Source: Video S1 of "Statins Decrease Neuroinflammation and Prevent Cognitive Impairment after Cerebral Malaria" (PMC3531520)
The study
The authors infect C57BL/6 mice with the malaria parasite Plasmodium berghei ANKA, a model of cerebral malaria, and test what the drug lovastatin does to brain vessels, brain inflammation and later memory. Control mice receive the same number of uninfected red blood cells (RBC).

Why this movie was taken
It is one of four matching movies (uninfected or infected, vehicle or lovastatin). This one shows an uninfected mouse given vehicle, labelled RBC+VEH in the frame. It is a single-panel intravital fluorescence view of venules on the brain surface (pial vessels), seen through a cranial window in an anaesthetised, ventilated mouse. Red is rhodamine 6G, injected into the blood to label circulating leukocytes. Mice were examined on day 6, 1 h after treatment. Venular segments 30-100 µm wide were scored for 30 s each; matching still images are at 200× total magnification. Frame interval is not stated; no clock or scale bar is visible in the frames supplied.

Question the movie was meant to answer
How do labelled leukocytes behave in these venules, and do any roll along or stick to the vessel wall?

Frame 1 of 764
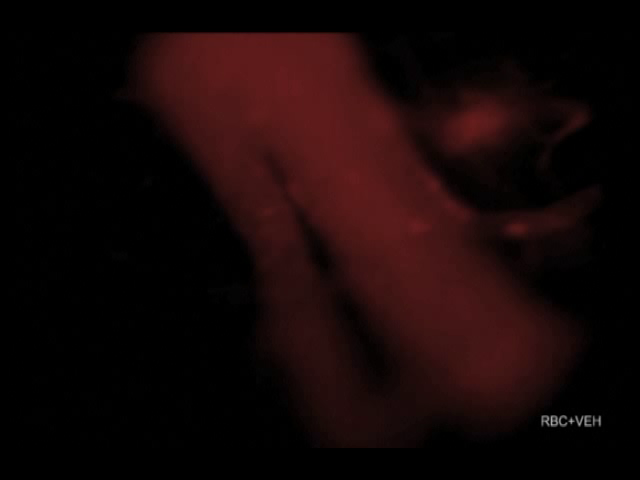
Blood is draining across the brain surface through a pial venule, where two limbs meet in a wide trunk and a small side branch joins the larger limb. Rhodamine 6G accumulates in the mitochondria of leukocytes and platelets, whereas mature red cells have none, so a leukocyte should stand out as a bright spot. The diffuse glow filling the lumen is probably dye in plasma plus labelled cells that are out of focus or too fast to resolve.

In other vascular beds, inflamed venular endothelium displays P- and E-selectin, which catch leukocytes and let them roll. Chemokines then activate leukocyte integrins, which grip ICAM-1 and VCAM-1 and stop the cell. Resting brain endothelium displays little of this machinery, so this uninfected, vehicle-treated mouse sets the baseline against which malaria and lovastatin are judged.

At this moment the wall is largely bare. Only a few compact spots suggest leukocytes: one within the larger limb near the side-branch mouth, one in the side branch itself, and fainter ones along the adjacent wall. A single frame cannot tell whether these cells are passing, rolling or stuck, nor which way blood flows; that depends on whether they hold position in later frames.

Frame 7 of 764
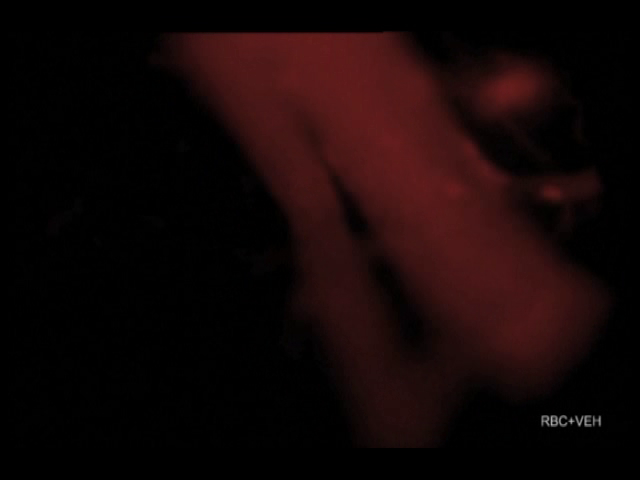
The few labelled cells are staying put against the vessel rather than travelling with the blood. The whole vessel bed shifts together late in this interval, probably from breathing, pulse or a move of the preparation. Measured against the fork and the side-branch mouth, the spot in the larger limb, the one in the side branch and the fainter ones along the wall keep their places. Cells carried freely in the stream would probably have separated from these landmarks, so these are better read as leukocytes held at the wall, or possibly stained cells in or just outside it.

The picture changes only once across these frames, so this is a comparison of two views, and it cannot separate firm adhesion from very slow rolling. A faint spot in the smaller limb is no longer visible, but focus changed with the shift, so its loss is not evidence of detachment. No new cell is seen arriving, and the wall remains mostly bare, consistent with a quiet endothelium. Flow direction is still unresolved.

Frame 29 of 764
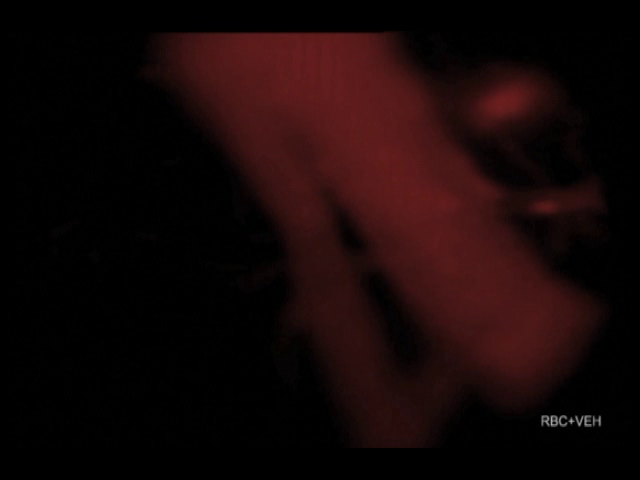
The same few cells remain held at the vessel, with no visible rolling or new capture. The spot near the side-branch mouth and the one inside the branch keep their places relative to the fork through two abrupt shifts of the whole bed. Persistence over this longer stretch strengthens the case against free flow and leaves little room for ordinary rolling, though stained cells in or outside the wall remain possible.

With the second shift, the limb spot and the wall spots blur and the branch spot smears lengthwise, while faint fine processes beside the smaller limb become clearer. The tissue has therefore probably moved in depth as well as sideways, perhaps with ventilation or pulse, so the fading is not detachment and the stretched spot is not a cell changing shape.

The sparse attachment still fits endothelium displaying few adhesion molecules, although these molecules are not labelled here. Cells in midstream remain unresolved, so flow direction and speed cannot be read.

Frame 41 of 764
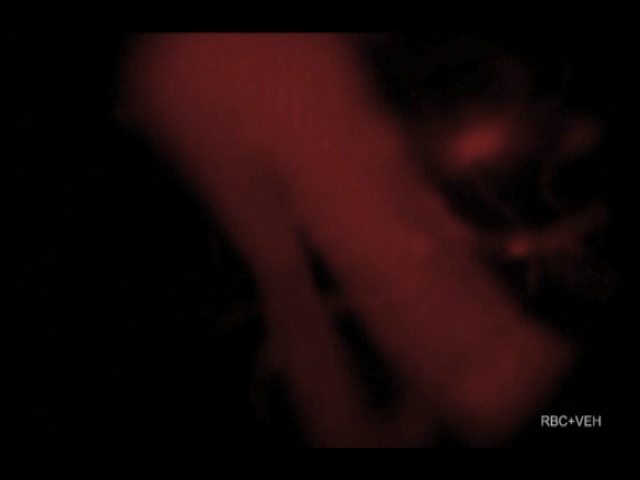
The same labelled cells are still held at the vessel, and nothing is seen rolling, detaching or newly arriving. When the bed comes back into focus partway through, the spot in the larger limb and the faint ones along the wall reappear beside the side-branch mouth, and the branch spot tightens from a streak to a compact body. This supports the earlier reading that focus, not detachment, made them fade. The limb and branch spots keep almost the same separation even as the whole bed then jumps and blurs again, so the movement belongs to the tissue, perhaps driven by ventilation.

The sharper view also shows fine, curved processes near the side branch, probably small vessels draining into it. The large oval glow outside the trunk moves with the bed and keeps its shape. It could be an out-of-focus vessel segment or stained perivascular tissue, so it should not be counted as an adherent leukocyte.

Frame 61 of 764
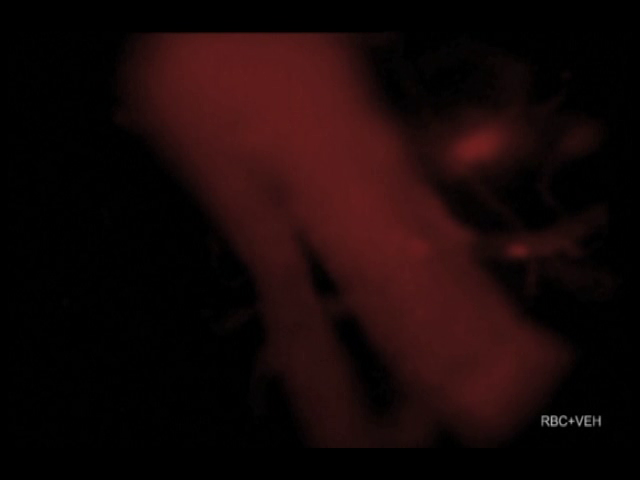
The venule wall stays quiet: the same few labelled cells remain held, with no cell clearly rolling, detaching or newly arriving. The spot in the larger limb and the one in the side branch keep the same separation, and both hold their places relative to the fork as the bed shifts slightly and returns. The faint wall spots near the branch mouth sharpen and then soften again, which follows focus rather than cells letting go.

Holding still this long fits firm attachment, which in other venules depends on leukocyte integrins gripping endothelial ICAM-1 or VCAM-1, but a stained cell in or outside the wall would look the same. Intravital studies commonly require about 30 s without movement before calling a leukocyte adherent. With no frame interval, these cells cannot yet be said to meet that test. The unchanging glow in the lumen also cannot show how fast blood is flowing.

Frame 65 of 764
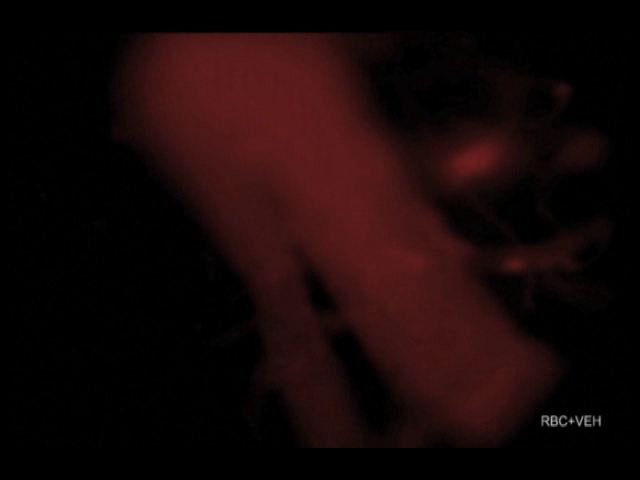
The labelled cells remain held at the vessel while the whole bed shifts again, and no leukocyte is clearly rolling, detaching or being captured. The limb spot, the branch spot, the fork and the oval glow outside the trunk all move by about the same amount in the same direction. The tissue has therefore moved, probably with ventilation, and the cells have not advanced along the wall.

Focus changes with the shift: the limb and branch spots soften, while the side branch and the small vessels beyond it become clearer. A bright point on one of these distant small vessels was already faintly present at the matching place, so it is not a newly arrived cell. A second faint spot farther along the side branch is less certain. It could be a stained cell coming into focus or one passing through, and only its persistence would tell. The sparse attachment expected of uninflamed endothelium is unchanged.

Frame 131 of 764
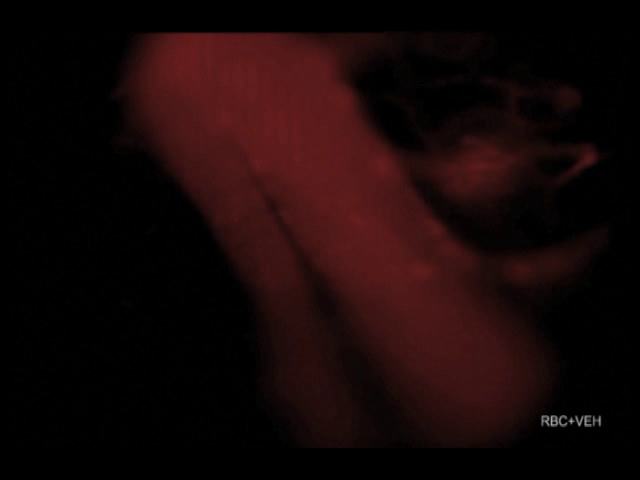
One leukocyte now moves along the vessel wall while its neighbours stay put. The focus first passes through a deep blur and returns at a different level, where a row of cells lies along the cleft between the limbs. On the larger-limb side of the cleft, one cell reappears about where it was seen before the blur. Over the next two distinct views it then slips roughly two cell widths toward the trunk and stops. The cell nearest the head of the cleft does not move, so tissue drift cannot explain this. Brief rolling that ends in a pause is the likeliest reading. Rolling cells are pushed by the blood, so it also suggests flow from the limb into the trunk, as expected where venules join.

The limb, side-branch and trunk-wall cells hold position once focus settles. They are more likely existing wall cells coming into focus than new captures, and attachment is still sparse.

The cleft extends farther between the limbs at this depth, so the fork is a weaker landmark than I assumed. The oval glow spreads into a patch crossed by fine vessels, favouring a vascular origin.

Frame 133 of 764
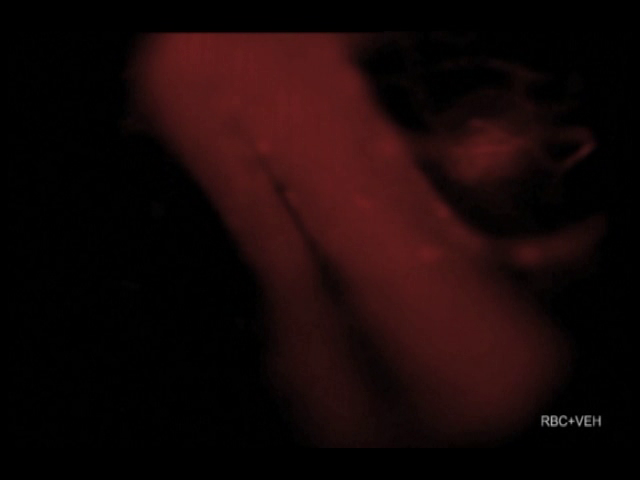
The venule's labelled cells stay attached while the tissue moves beneath the lens, and the cell that slipped along the cleft has come to rest. Between these two views the limb spot, the branch spot, the wall spots beside the branch mouth and the one on the trunk all move together by nearly the same amount, keeping their spacing. The recently mobile cell also keeps its distance from the one at the cleft head. A pause after movement suggests that its bonds to the wall are now holding, although a single step between views is too short to exclude slow rolling.

Several of these spots also become more compact, and the one at the head of the cleft now stands out. That cell was already present at the matching place, so it has come into focus rather than been captured.

The small vessels outside the trunk share most of the shift but less of its sideways part. The brain surface has therefore probably tilted or deformed slightly, perhaps with ventilation or pulse. Attachment remains sparse.

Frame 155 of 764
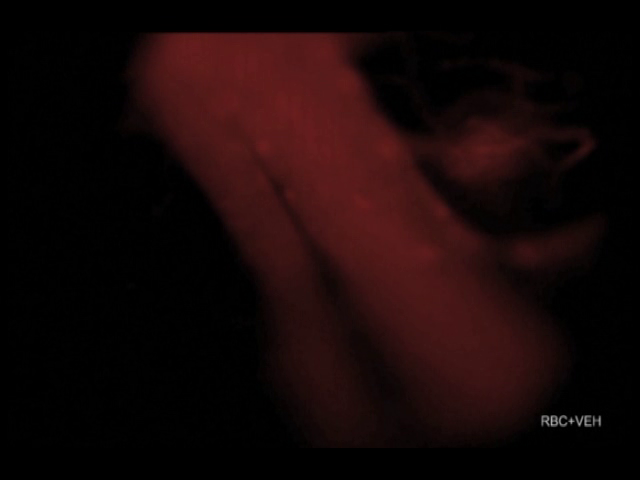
The venule keeps its small set of attached cells, and none is seen rolling or letting go here. The bed shifts and blurs, then returns almost to its starting place. The spots at the head of the cleft, on the trunk wall, within the larger limb and beside the branch mouth reappear with their spacing unchanged. The cell that had slipped along the cleft also stays where it stopped, so its rolling has given way to a longer hold. Such switching between movement and arrest fits weak, intermittent bonds, though which molecules form them is not shown. For the other cells, surviving another excursion as a fixed pattern favours firm attachment over slow rolling, although stained cells of the wall itself would also stay fixed.

A further spot at the trunk's edge, farther from the branch than the others, is present throughout and keeps its distance from the trunk-wall cell, so it is not a new arrival. The cleft-head cell sharpens while the limb and branch spots soften, so the focal plane has probably tilted or moved in depth. Attachment remains sparse, as expected of uninflamed endothelium.

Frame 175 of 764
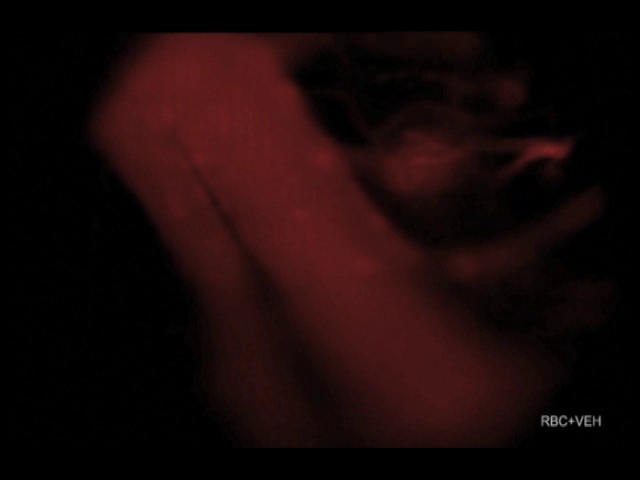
The venule's attached cells hold their pattern through a large sideways move of the bed, and none is seen rolling, arriving or letting go. The displacement is mostly complete early, the cells blur, and then the spots at the cleft head, on the trunk wall, in the larger limb and in the side branch reappear, all displaced by nearly the same amount. The far trunk-edge spot moves with them and keeps its distance from the trunk-wall spot. The cell that slipped along the cleft earlier also remains where it stopped. Firm attachment, or at least a sustained pause, is favoured over continuous rolling.

The move also exposes more of the small-vessel network outside the trunk. The two arms of a small loop meet in a bright segment that previously lay beyond the visible area, so it is not newly perfused. A fine vessel appears to run from this network past the oval glow to the trunk wall, probably as a tributary. Because the trunk-wall spot sits where it meets the wall, that spot could be the vessel's mouth rather than an adherent leukocyte.

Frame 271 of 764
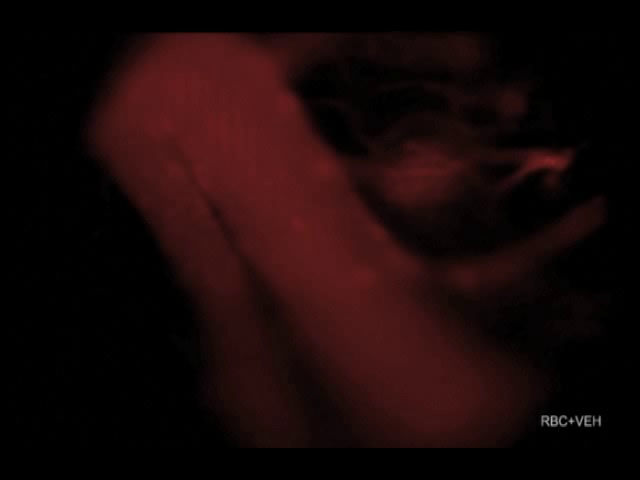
The cell paused beside the cleft starts moving again, while the rest of the venule's attached cells hold. About a third of the way through, it slips roughly two cell widths toward the trunk between two successive views, pauses, and then closes more slowly on the stationary cell at the cleft head, ending just short of it. Both cells lie on the same side of the dark line, and one moves while the other stays, so neither tissue drift nor focus accounts for the approach. Stop-and-go travel of this kind fits a rolling leukocyte repeatedly caught and released by the wall. It heads the same way as before, again suggesting flow from limb to trunk.

The limb, branch, trunk-wall and far trunk-edge cells keep their places, apart from one brief change of depth that sharpens the first two and softens the others. A soft, rounded body also appears inside the larger limb in one view late in the interval and is absent from the next. It is probably a leukocyte passing in the stream. A faint stationary spot shows on the smaller-limb side of the cleft, opposite the cleft-head cell. Interaction is sparse but not absent.

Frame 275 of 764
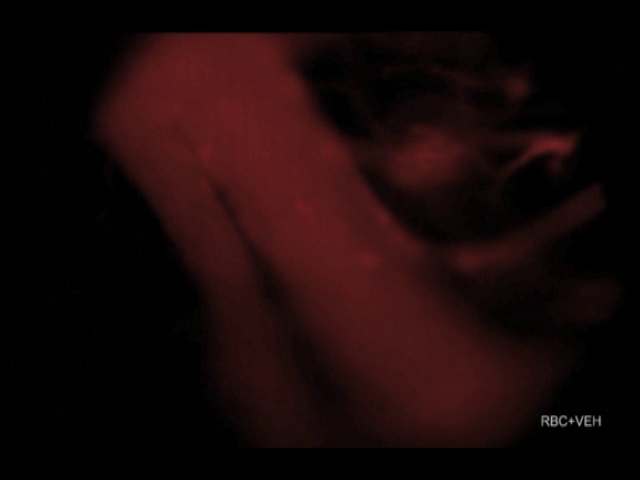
The leukocyte that travelled along the cleft has all but reached the stationary cell at the cleft head, and the two now blur into one elongated spot. The rest of the attached cells stay put while the tissue moves back, reversing the recent drift. The trunk-wall, mid-limb, limb and branch spots all move by nearly the same amount. The limb and branch spots end slightly closer together, but the branch spot is a broad blur and the bed changes depth, so this is weak evidence for creeping there.

The cleft-head cell again stands out, while the one on the smaller-limb side fades. Both had been visible together just before, which favours two stationary cells at different depths over one cell crossing. The cleft also looks shorter as they trade visibility, as expected if focus has moved to another level of the junction. The moving cell could be slowing against its neighbour or simply be hidden by it. Attachment remains sparse.

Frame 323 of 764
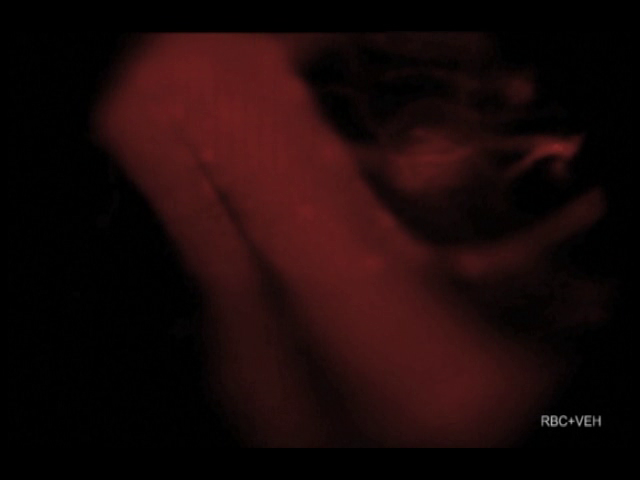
The leukocyte that rolled along the cleft can no longer be told apart, and the cleft-head cell it approached is again a single compact body. It may have lodged against that cell, passed beyond it into the trunk or been released. The views are too widely spaced to decide, and no clear departure is seen.

The other attached cells come through another change of focus in place. The cleft-head, mid-limb and limb cells all end displaced by nearly the same small amount, so the tissue moved. Late in the interval the limb and branch spots fade while a curved vessel over the oval glow becomes clearer. Both spots then return, so neither cell detached, and the branch spot no longer sits closer to the limb spot.

The cleft-head cell lies beside the dark line dividing the limbs, and a fainter brightening persists on the smaller-limb side, supporting two stationary cells. In other venules, slow flow near junctions favours adhesion, so local shear may help hold leukocytes here even on quiet endothelium. That is a guess, since flow speed is unresolved and a stained wall cell would look the same.

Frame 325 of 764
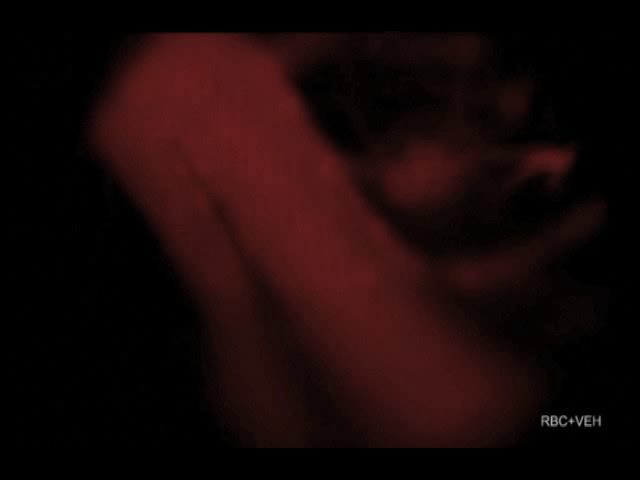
The attached cells show no sign of letting go. The brain surface moves sideways and in depth within about two frames, and most cells become too blurred to follow. The limb and branch cells spread into broad, faint patches but keep roughly their previous separation, and the trunk-wall spot stays visible where the fine tributary appears to join. All three move by about the same amount and in the same direction as the oval glow, as cells fixed to the tissue should.

The cleft-head and mid-limb cells can no longer be made out. The curved vessel over the oval glow and the finer vessels beyond it blur at the same time. Vessels cannot detach, so loss of focus explains the fading better than cells being released into the blood. Ventilation or pulse is the probable cause. Rolling and new capture are not seen, but in this blurred view a faint or brief event could be missed.

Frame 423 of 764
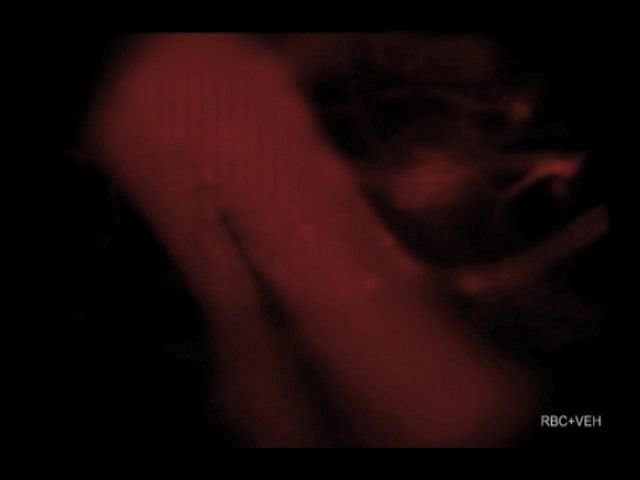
The venule's attached cells come through the deep blur still in place, so none that can be followed was released, and no rolling or new capture is seen. As focus recovers, the limb and branch cells tighten into compact bodies and the wall spots beside the branch mouth return. Midway these fade while the trunk-wall spot, a bright spot farther along the trunk edge and the curved vessel over the oval glow sharpen; then the first group comes back at nearly its former spacing. The attached cells therefore seem to form two sets at different depths around the vessel, seen by turns as the brain surface moves.

The far trunk-edge spot keeps its place relative to the cleft-head cell, as it has since it was first noticed, and is simply brightest at that second depth. Such persistence argues against a passing leukocyte, though a stained wall cell remains possible. No second cell is seen following the earlier traveller along the cleft. Counted across both depths, attachment is still sparse, consistent with endothelium that is not strongly activated.

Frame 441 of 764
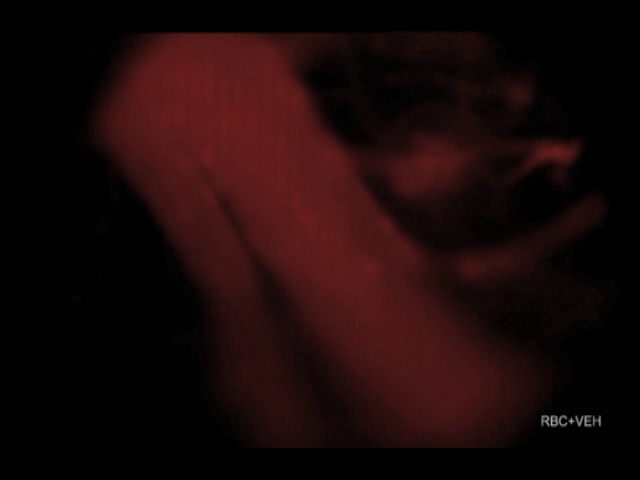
The venule's attached cells ride out another brief loss of focus without letting go. Before the blur, two small bright points appear in the larger limb near the mid-limb cell, in one view only. They are probably labelled cells or platelets passing close to the wall, since nothing remains at that place once focus returns. The views are too few to show whether they rolled.

The brain surface then moves in depth and stays blurred for much of the interval, and returns displaced, probably with ventilation or pulse. The cleft-head, mid-limb and limb cells fade together and reappear, and with the branch cell and the oval glow they all end shifted by nearly the same amount, as cells fixed to the wall should. The trunk-wall and far trunk-edge cells also return.

While the limb cell is lost in the blur, the branch cell stays visible as a distinct body. My grouping into two sets at different depths was therefore too simple: the attached cells probably sit over a range of depths around the curved walls. Attachment remains sparse, as before.

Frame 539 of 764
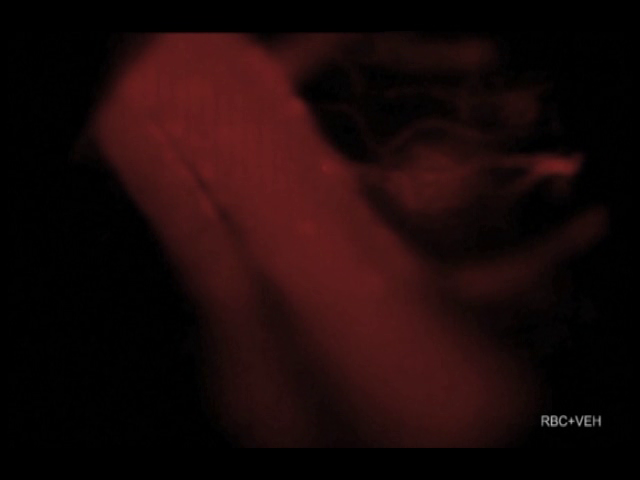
The venule keeps its sparse attached cells through two changes of focal depth, and none is seen rolling or newly captured. First the branch cell sharpens into a compact body among fine vessels joining the side branch, while the cells beside the cleft vanish. Then it blurs, and the trunk-wall and far trunk-edge spots return at their usual places. The branch end and far trunk therefore probably lie at different depths, as on a curved or tilted brain surface, so depth varies along the vessel as well as around its wall.

Two spots beside the cleft are now visible together, supporting two stationary cells over one crossing. The dark line between the limbs runs well past them into the trunk, so the cell I placed at the cleft head may not sit at the true junction. That weakens my guess that slow junctional flow holds it. The limb and branch cells are too blurred now to confirm, but similar fading has reversed before.

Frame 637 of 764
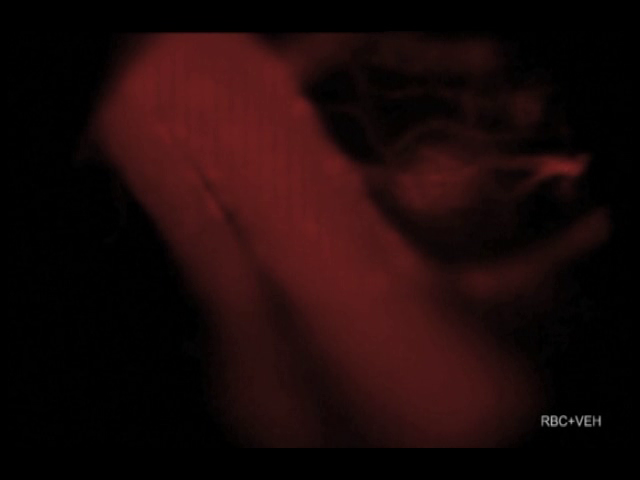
The venule still holds its attached cells, and the limb and branch cells left in doubt last time prove not to have detached. Partway through, the focal depth changes: both sharpen at about their usual separation, with the two wall cells beside the branch mouth and the bright point on a distant small vessel. While this view lasts, the four venular cells keep their spacing, and none is seen rolling or newly captured. Focus then returns to nearly its earlier level: these cells blur, while the cleft cell and, more faintly, the trunk-wall and far trunk-edge spots reappear.

The same places recovering after repeated fading favours long-held cells over a succession of passing leukocytes, though stained wall cells remain possible. The bright point on the distant vessel has now returned too; it could be a lodged cell or a vessel turning into the cortex. Attachment remains sparse, with no sign that the endothelium is becoming more adhesive.

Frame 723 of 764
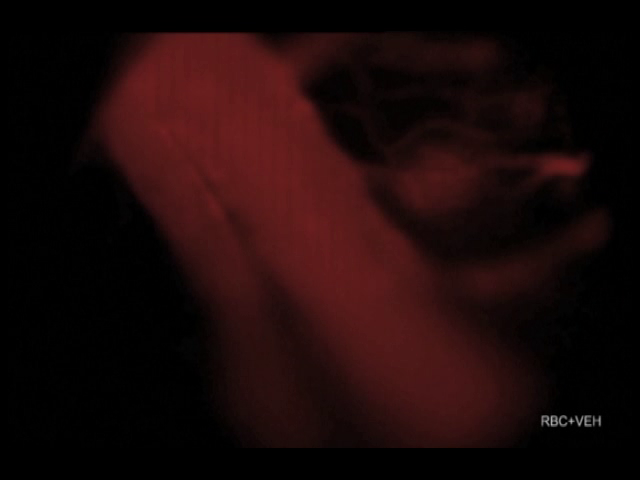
One attached leukocyte lets go. The trunk-wall cell beside the tributary mouth is sharp in the first few views of this interval and is gone in the next. The far trunk-edge cell, the cells beside the cleft and the fine vessels next to it remain in view, so loss of focus does not explain it. It does not return, although the tributary still meets the wall at the same place. The spot was therefore a cell rather than the vessel's mouth, and its hold was reversible. A faint streak on the wall farther along the trunk in the next view could be the cell leaving, but that is a guess.

The cell on the larger-limb side of the cleft and its partner across the dark line both hold, as does the far trunk-edge cell. By the end the dark line runs deeper into the trunk, toward a spot already faint at the start. It may be the limbs' adjoining walls lying side by side, which would put these cells along a shared margin.

If the movie plays at about 25 frames per second, which is a guess, the cells still held would have stayed for nearly 30 s, close to the usual adhesion criterion, and the trunk-wall cell for less. Attachment remains sparse.

